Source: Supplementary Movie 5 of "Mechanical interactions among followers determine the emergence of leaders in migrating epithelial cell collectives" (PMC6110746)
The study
The authors grow confluent epithelial monolayers inside a confinement, lift it off so the sheet migrates into free space (a wound-healing model), and measure forces to study how leader cells, which have a large lamellipodium and move ahead of the group, arise at the margin.

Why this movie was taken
It is one of a pair of traction force movies of different regions of the margin, made to compare them. The cells appear to be untreated MDCK II (dog kidney) cells, the paper's main line, though the caption does not name them. They sit on a soft fibronectin-coated polyacrylamide gel (about 11 kPa) holding fluorescent beads; bead displacements give the traction stress cells exert on the gel. Single panel: a transparent traction map over phase contrast. Colour bar: yellow 0 to magenta 200 Pa. The small marks on a grid are probably traction vectors, but are not explained. The monolayer is on the right, free space on the left. The printed clock runs from 00:00 to 10:20, probably hours:minutes. No scale bar.

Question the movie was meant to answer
How is traction distributed at and behind this stretch of margin over time, and how does it relate to what the margin cells do?

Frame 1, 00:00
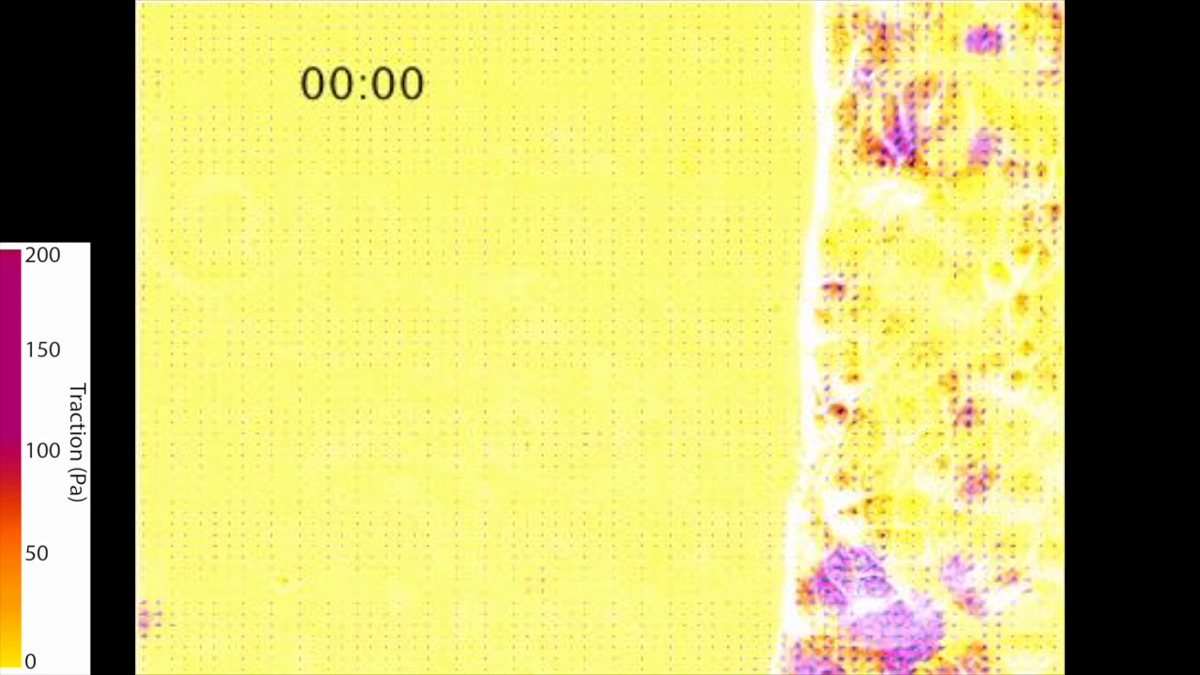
This is an epithelial sheet, probably MDCK II, just released from confinement. Its cells are joined by cadherin junctions coupled to actomyosin, and they grip the fibronectin-coated gel through integrin adhesions. Myosin contraction loads those adhesions, and the gel deforms under the pull, so the map reports how hard cells pull on the substrate; stress passed between cells through their junctions is not shown directly. In other migrating epithelial sheets, margin cells extend Rac- and Arp2/3-driven lamellipodia and pull the gel back toward the sheet, but traction also arises many rows behind. The movie can test whether force along this margin comes from the front cells, from followers, or both, and whether it precedes any leader.

At the start the sheet has not visibly begun to advance: the margin is nearly straight, with a bright phase halo suggesting a thick, rounded edge, and no broad lamellipodium is evident. Traction is already patchy. Strong patches, many at the upper part of the scale, lie under multicellular groups near both ends of this stretch, the largest reaching from near the margin into the rows behind. Between them, the margin cells pull only at small, scattered spots. Contractile load is therefore uneven before any leader is apparent, perhaps inherited from the confined state. The cell-free gel is near zero, as expected, so its isolated far patch is probably noise.

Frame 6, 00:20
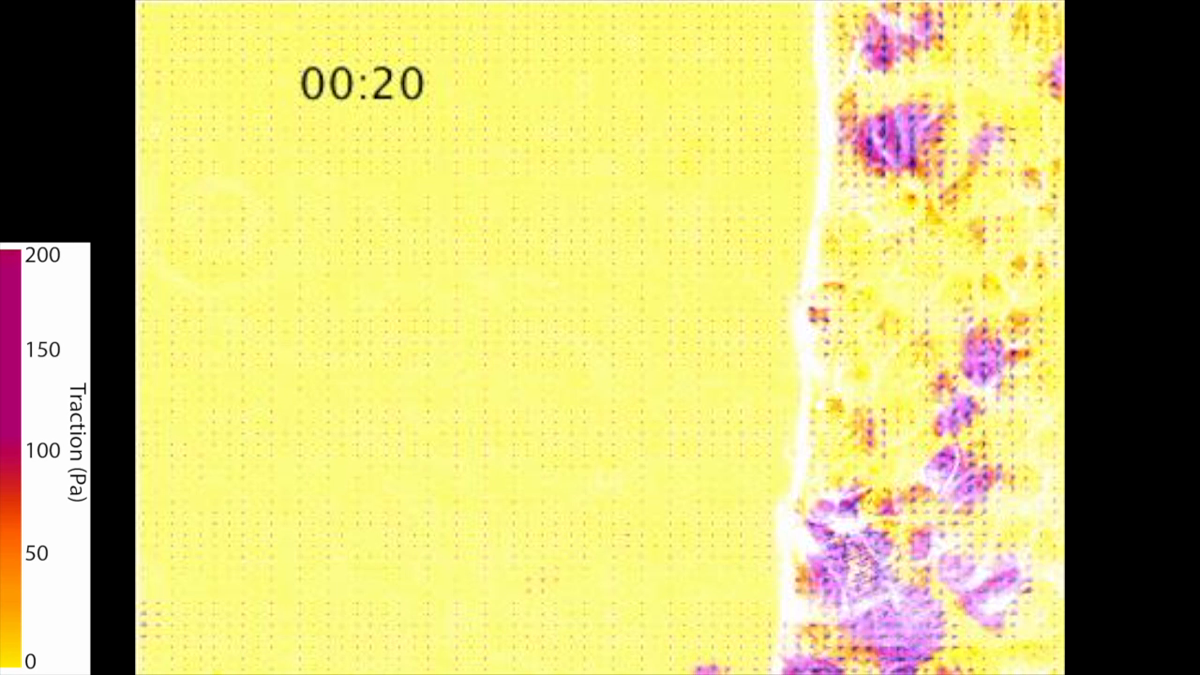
Over these 20 minutes the sheet raises its pull on the gel mainly behind the margin, before the front has advanced appreciably. Several rows back, followers in the middle of this stretch now form a broken chain of strong traction patches where only small spots existed. The group near the lower end recruits neighbours up to just behind the margin, and the strong patch near the upper end broadens. The margin cells between these groups still pull weakly; one of their small hotspots has gone, and the edge bulges only slightly, without a clear broad lamellipodium.

This speed suits existing myosin and adhesions being loaded, probably through Rho–ROCK activation, with no need for new gene expression. Release may also have shifted tension that junctions previously balanced onto the substrate. Some patches faded, including one in the upper rows, so part of this may be ordinary fluctuation. The far patch on cell-free gel has largely vanished, supporting noise.

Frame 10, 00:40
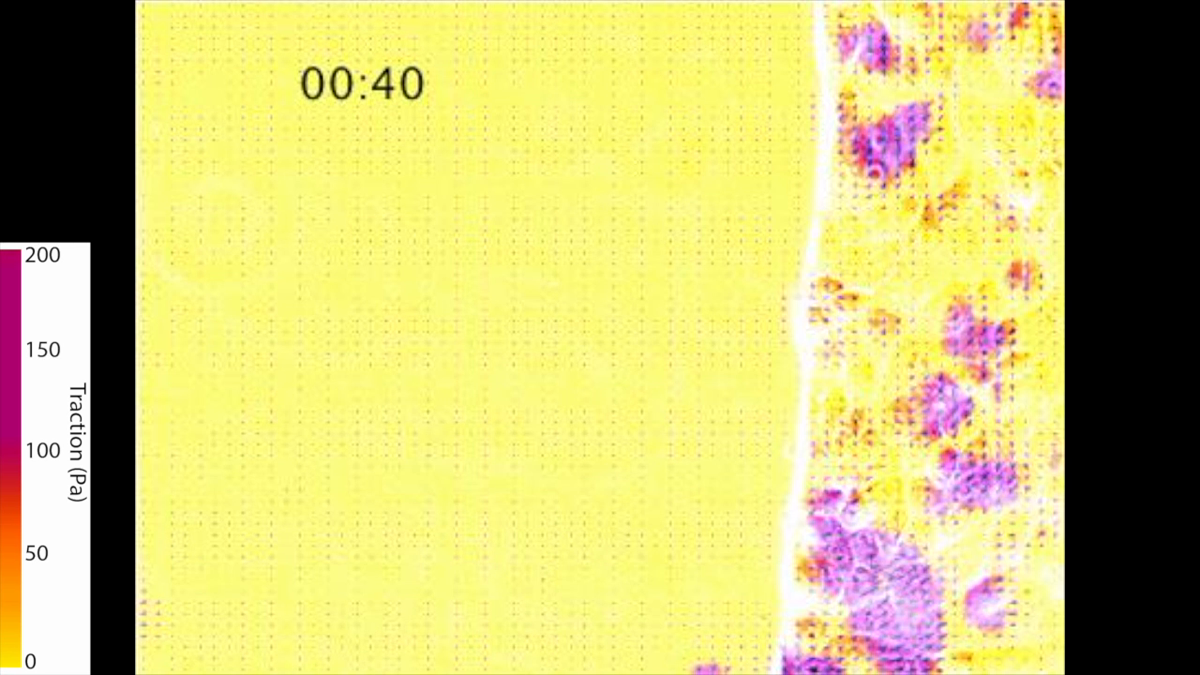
The followers hold their pull on the gel while the front stays almost still, so strong traction behind this margin is more than a brief flicker. The chain several rows back persists: its middle group grips a wider area, while its neighbours reshape and the lowest shifts deeper into the sheet. Near the lower end, separate patches have merged into one broad multicellular domain reaching close to the margin, but the smaller domain behind it has shrunk.

In other cells, many focal adhesions turn over within tens of minutes, so these groups are probably renewing adhesions under sustained myosin tension, with junctions perhaps sharing load between neighbours. Gains beside losses suggest local redistribution rather than a uniform rise.

At the slight bulge, the margin hotspot has weakened into scattered spots, and no broad lamellipodium is evident. Strong follower force is therefore present without any visible leader, and by itself does not show that one will form.

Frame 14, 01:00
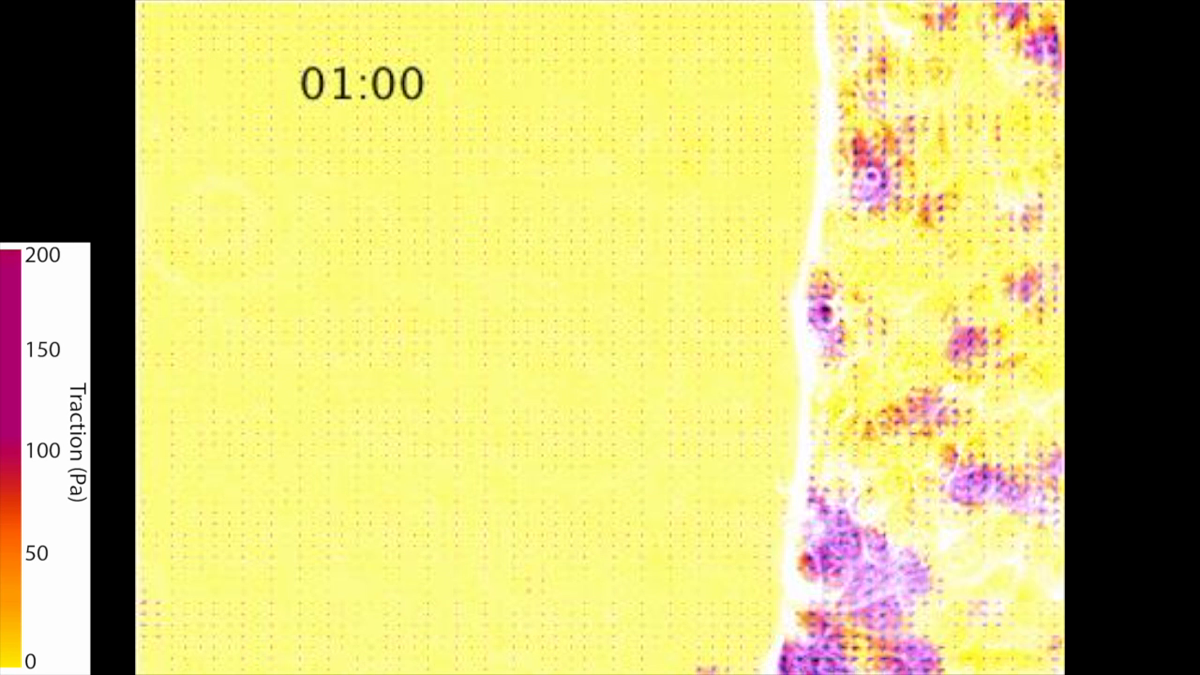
Many followers now release part of their grip, while cells at the small bulge begin to pull harder. The strong chain several rows back has broken down: its upper two groups shrink and weaken, and only the lowest stays strong, stretching deeper into the sheet. Near the upper end, one near-margin group has almost gone quiet and its larger neighbour has shrunk. The lower-end domain also contracts at its rear but keeps a strong grip near the margin. Follower traction in the chain is thus a pulse lasting tens of minutes, whereas the group at the lower end has held its load for the whole hour.

Falling myosin activity or adhesion disassembly could unload the gel, or junctions could be balancing more of the tension between cells; this map cannot separate these.

At the bulge, scattered spots have become one compact hotspot, probably adhesions reinforced under load. Its rise as the followers behind it relax hints at load transfer, but earlier fluctuation there urges caution. The front has barely moved, and no broad lamellipodium is evident.

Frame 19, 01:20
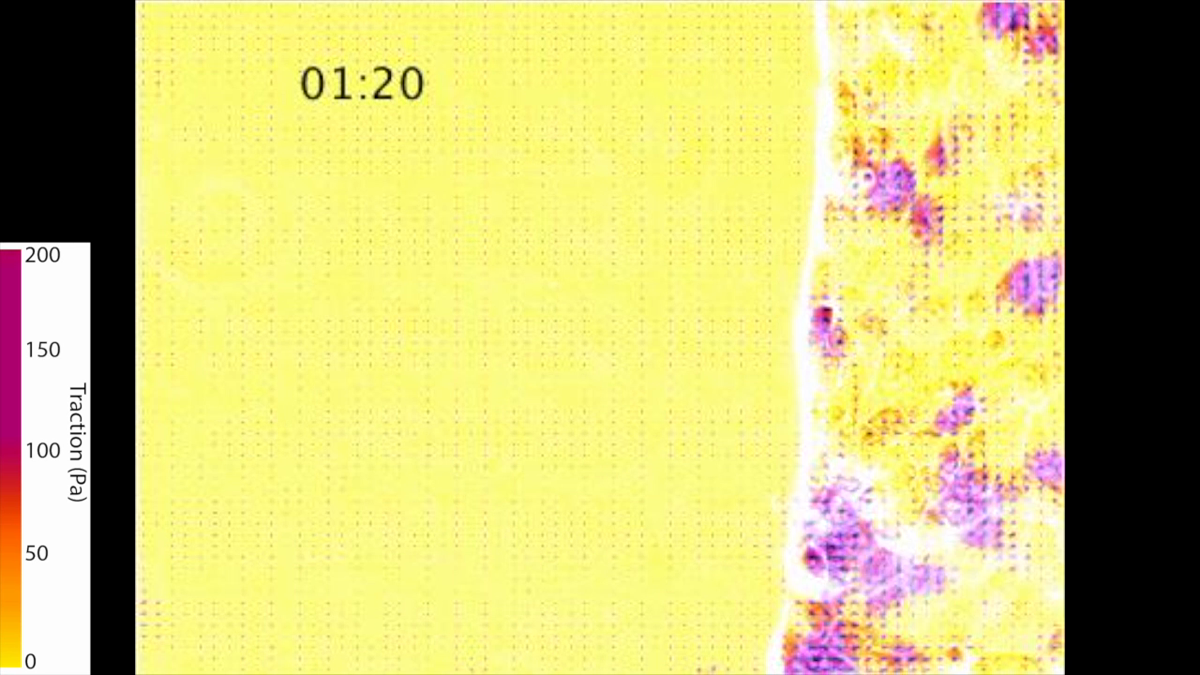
The followers are moving their pull between neighbouring groups rather than simply relaxing. Deep in the sheet, behind the bulge, a previously modest group now grips strongly over a wider area, while the strong group just below it has gone quiet. Farther down, one broad patch condenses into a compact hotspot deeper in the sheet, and the lowest group of the old chain reshapes. Near the upper end, the strong near-margin patch sits slightly deeper with new satellites, whereas the lower-end domains thin mainly at their rear. Asynchronous myosin pulses with adhesion turnover probably explain this, but 20-minute sampling cannot tell a moving patch from one fading as another forms.

The bulge cells keep a strong but smaller hotspot, so their adhesions have held under load for at least 20 minutes. Because it shrank slightly while some followers regained force and others lost it, simple load transfer remains unproven. The margin has not advanced, and no broad lamellipodium is evident.

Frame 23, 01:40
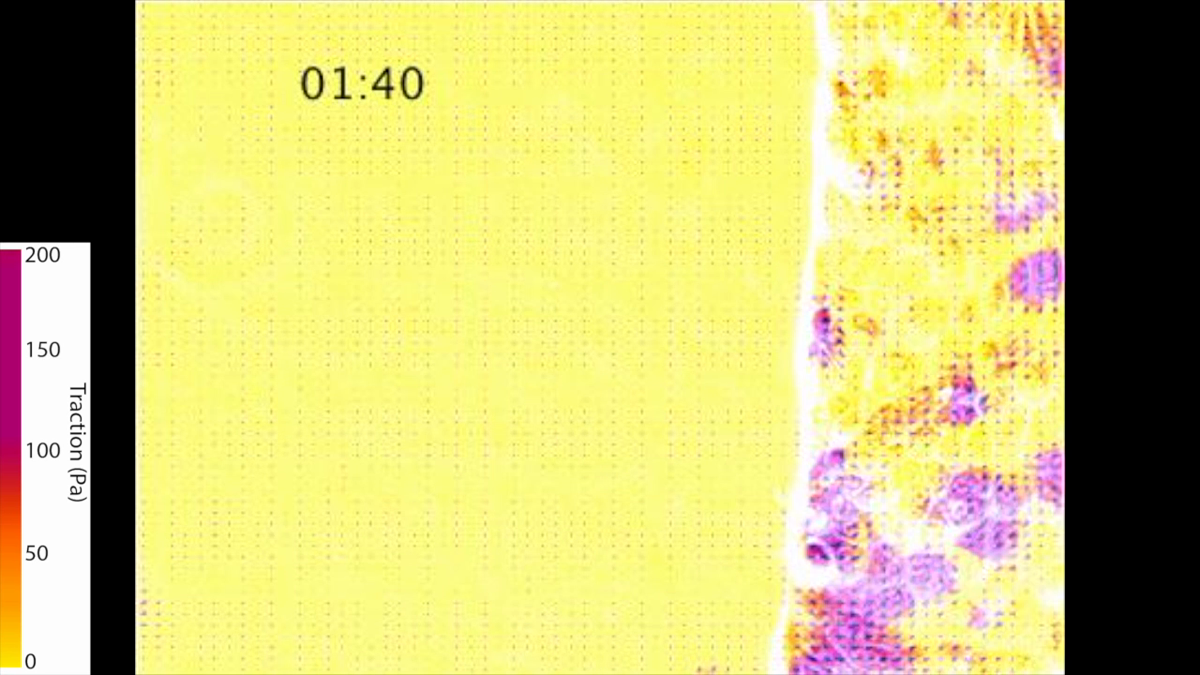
The sheet is concentrating its pull toward the lower end, while cells near the upper end largely let go. The strong near-margin group there has dropped to weak scattered spots within one 20-minute step, and the deep group above it has thinned to oblique streaks. Followers near the lower end do the opposite: the lowest domain broadens deeper into the sheet and joins the one above, reversing its earlier thinning, and a compact new hotspot appears close to the margin above them.

So abrupt a loss probably reflects adhesion release or a drop in myosin activity, though tension could also have passed to junctions. Between these regions, a follower group keeps its grip as a band of intermediate traction behind the margin strengthens toward it, perhaps cells becoming mechanically coupled.

The bulge hotspot and the deep group behind it both persist, so these cells hold load for longer than their neighbours. The margin still has not advanced, and no broad lamellipodium is evident: high traction alone is not yet moving this front.

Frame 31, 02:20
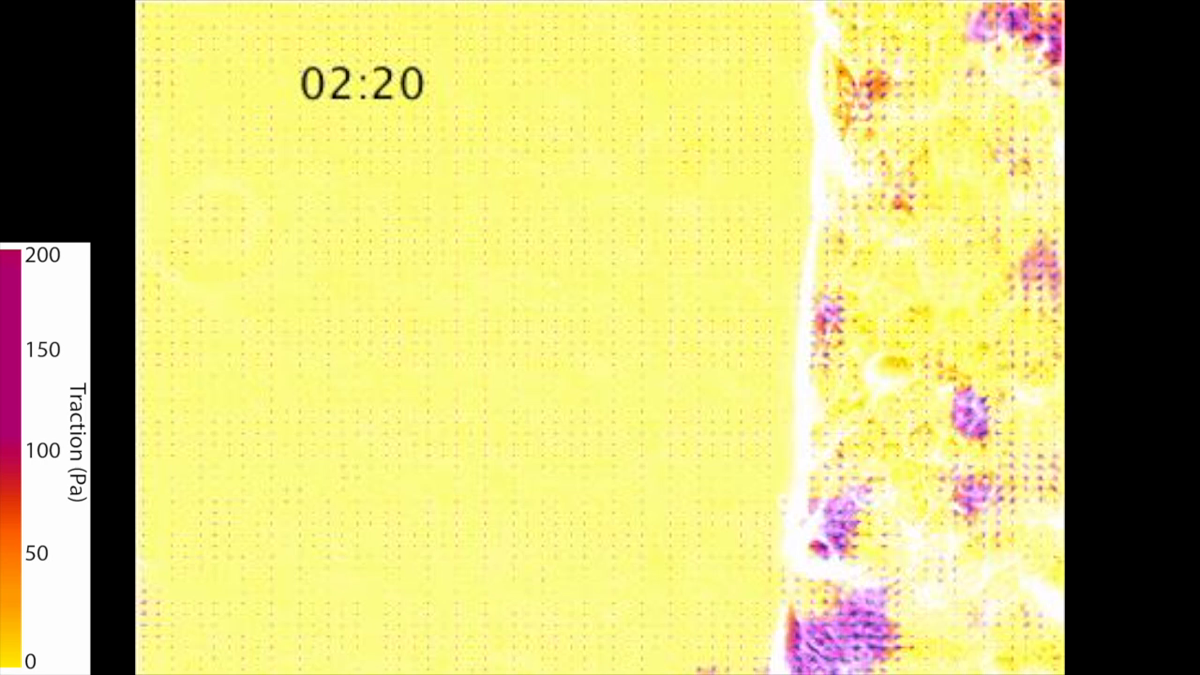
Followers across much of the sheet are unloading the gel, leaving a few compact gripping groups. The loss begins by 02:00 and deepens by 02:20: the lower-end domain loses its rearward extension but keeps a strong core just behind the margin, the near-margin group above it shrinks, and the large domain deeper in dwindles to a small patch. The intermediate band disappears while its neighbouring hotspot persists, weakening my suggestion that this band marked lasting coupling.

Only the deepest rows near the upper end clearly gain traction, so the pull is being redistributed as well as reduced. Local myosin relaxation and adhesion turnover probably contribute, although junctions may now carry some of the load.

The mid-margin hotspot fades by 02:00 and partly recovers by 02:20, as the deep group behind it weakens, so their persistence was overstated. Behind this hotspot, one cell becomes bright-rimmed, perhaps rounding for division or extrusion. The margin barely moves, and no broad lamellipodium is evident.

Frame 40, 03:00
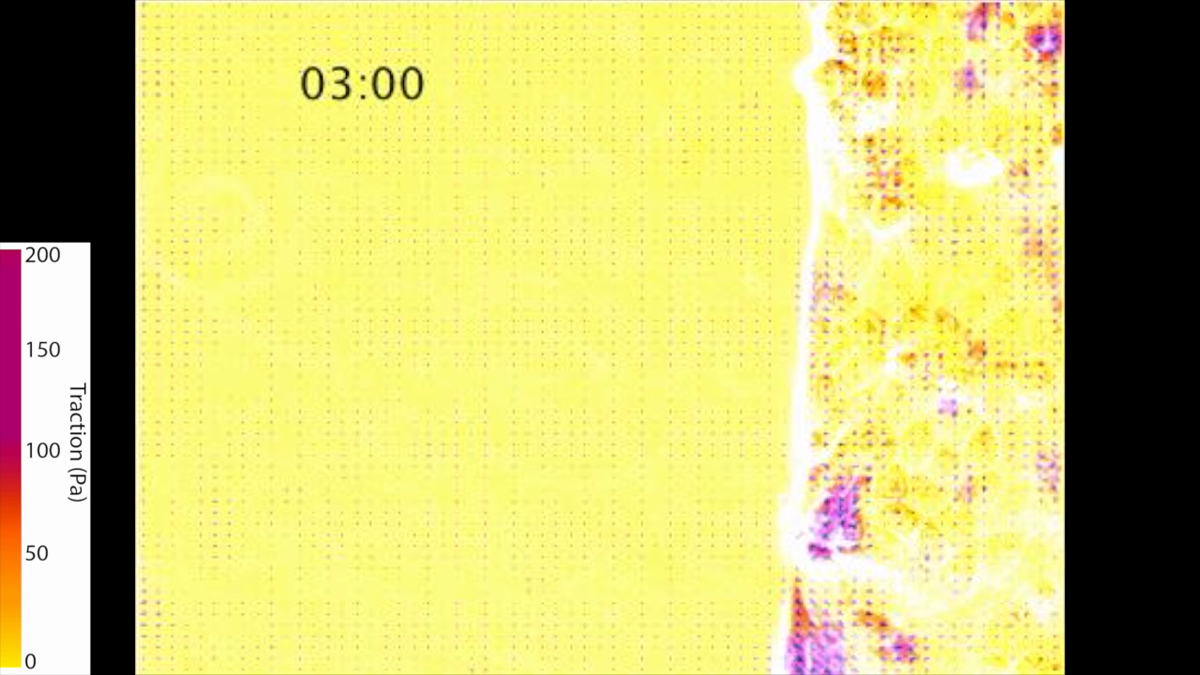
Followers keep unloading the gel, so the strongest remaining traction now sits close to the lower margin. Two compact groups deep in the middle and lower sheet lose their strong grip by 02:40, leaving only faint traces, and the deepest rows near the upper end shrink to small spots. A loss within one 20-minute step fits adhesion release or a local myosin drop better than slow remodelling. Nearby, cells take up weak, scattered traction, too little to match what was lost.

The lower-end domain again lets go from its rear, leaving a small satellite. The near-margin group above it holds its load and reshapes, while the mid-margin hotspot fades by 03:00.

Near the upper end, the margin cells push out a small blunt bulge by 02:40, and it persists. They pull only moderately, so local protrusion here does not require the highest traction; it is not yet a leader lamellipodium. The bright-rimmed cell has lost its rounded outline, its fate unresolved between division and extrusion.

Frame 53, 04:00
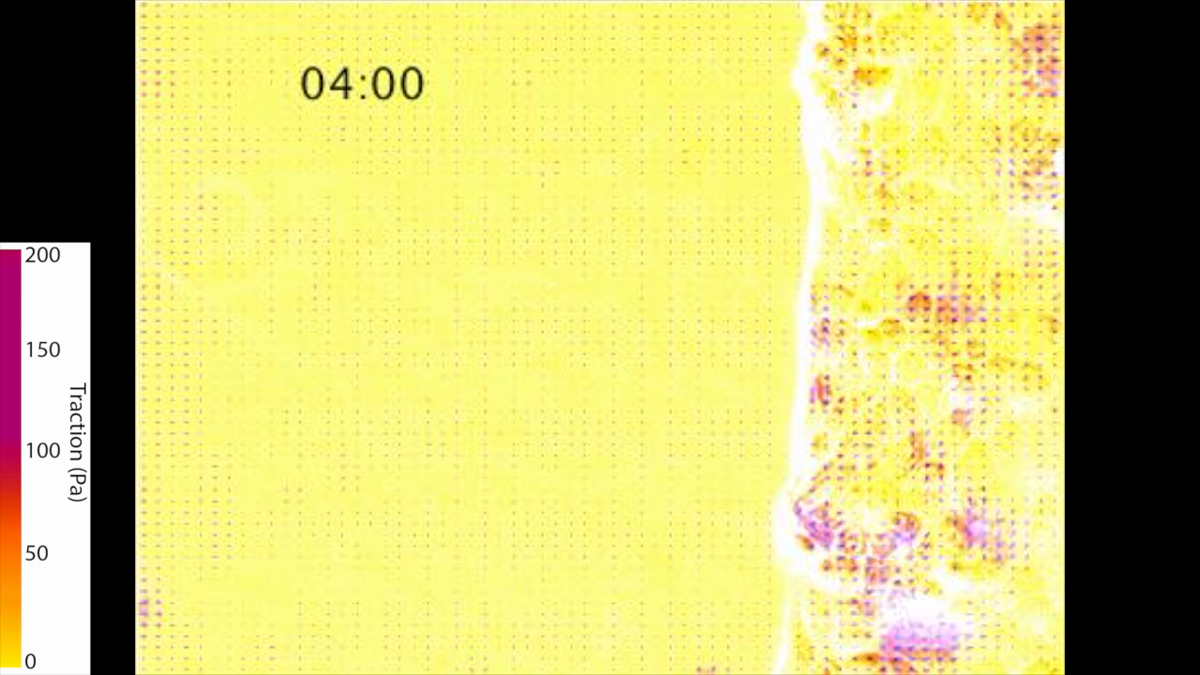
Near the lower end, the gripping cells regroup around a small forward bulge in the margin. The near-margin group that held its load earlier condenses by 03:20, then sits right behind this bulge as it becomes a rounder lobe. Its cells are probably building new adhesions near the front while rear ones disassemble. Traction and protrusion coincide here, but the group's strongly gripping area has about halved by 04:00 and the lobe has gained only a fraction of a cell width. It is blunt and lacks a clear broad lamellipodium, so it is at most a leader candidate.

The lowest margin domain shrinks by 03:20 and is almost silent by 03:40, just as followers several rows back begin to grip strongly. By 04:00 more followers behind the lobe join in, leaving patchy traction from front to rear. Load may be passing through junctions, but independent myosin pulses would look similar.

Two small hotspots also appear at the mid-margin by 04:00 without local advance, while the deepest upper rows pulse at 03:20 and then weaken. These gains are local: the sheet as a whole keeps unloading, and strong traction now covers about 2% of it, against 18% at 00:40.

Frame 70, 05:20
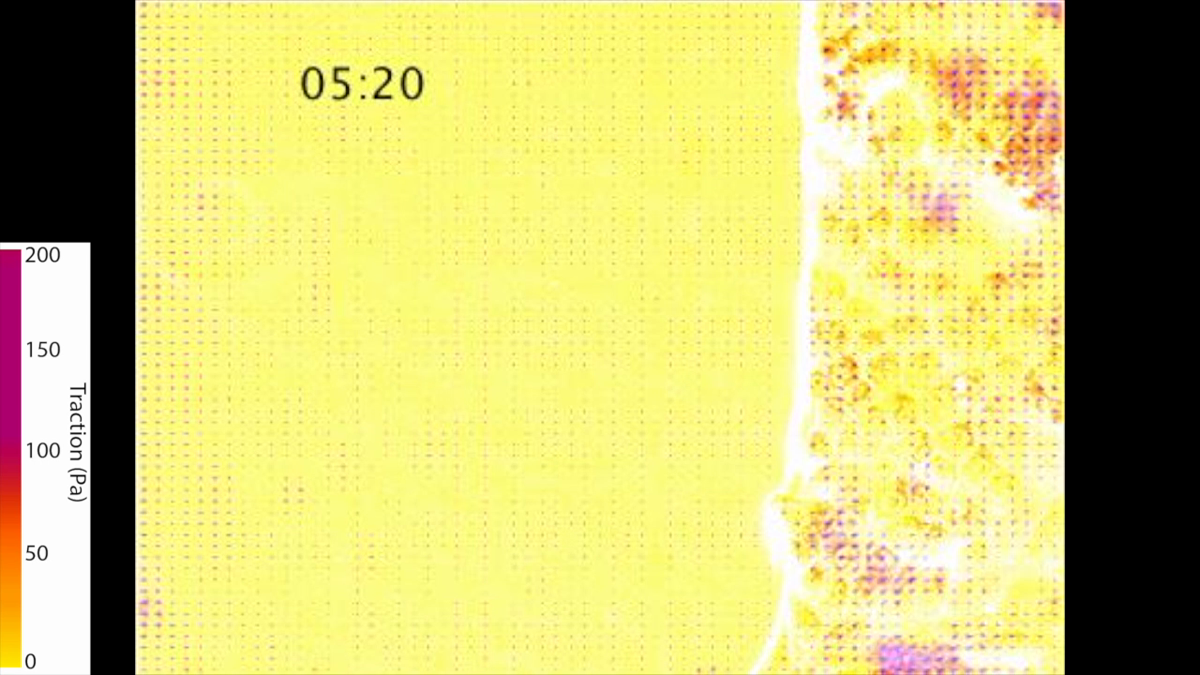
The followers near the lower margin let go, and by 04:40 no strong traction remains anywhere in the visible sheet. The mid-margin hotspots vanish by 04:20, the cells behind the lobe weaken, and the lowest deep group has nearly let go by 04:40, though it grips strongly again by 05:20. That return looks more like pulsing than exhaustion. Yet the sheet still carries far less load than in its first two hours, so myosin activity has probably fallen widely, or junctions now balance more of it. Upper followers meanwhile recruit neighbours steadily, forming a broad multicellular domain by 05:00 that persists, perhaps coupled across junctions, but most of it stays near the middle of the scale.

At the lobe, traction recovers by 05:00 as an oblique band running rearward. By 05:20 the tip is more angular and slightly farther forward, with the load behind it rather than at its edge. Its cells probably spread through actin-driven protrusion while followers anchor them, but a broad lamellipodium is still unclear. The margin below also advances, so this progress is shared.

The upper blunt bulge has merged into a straighter edge by 05:20 despite moderate traction behind it, so follower force at this level does not make a leader.

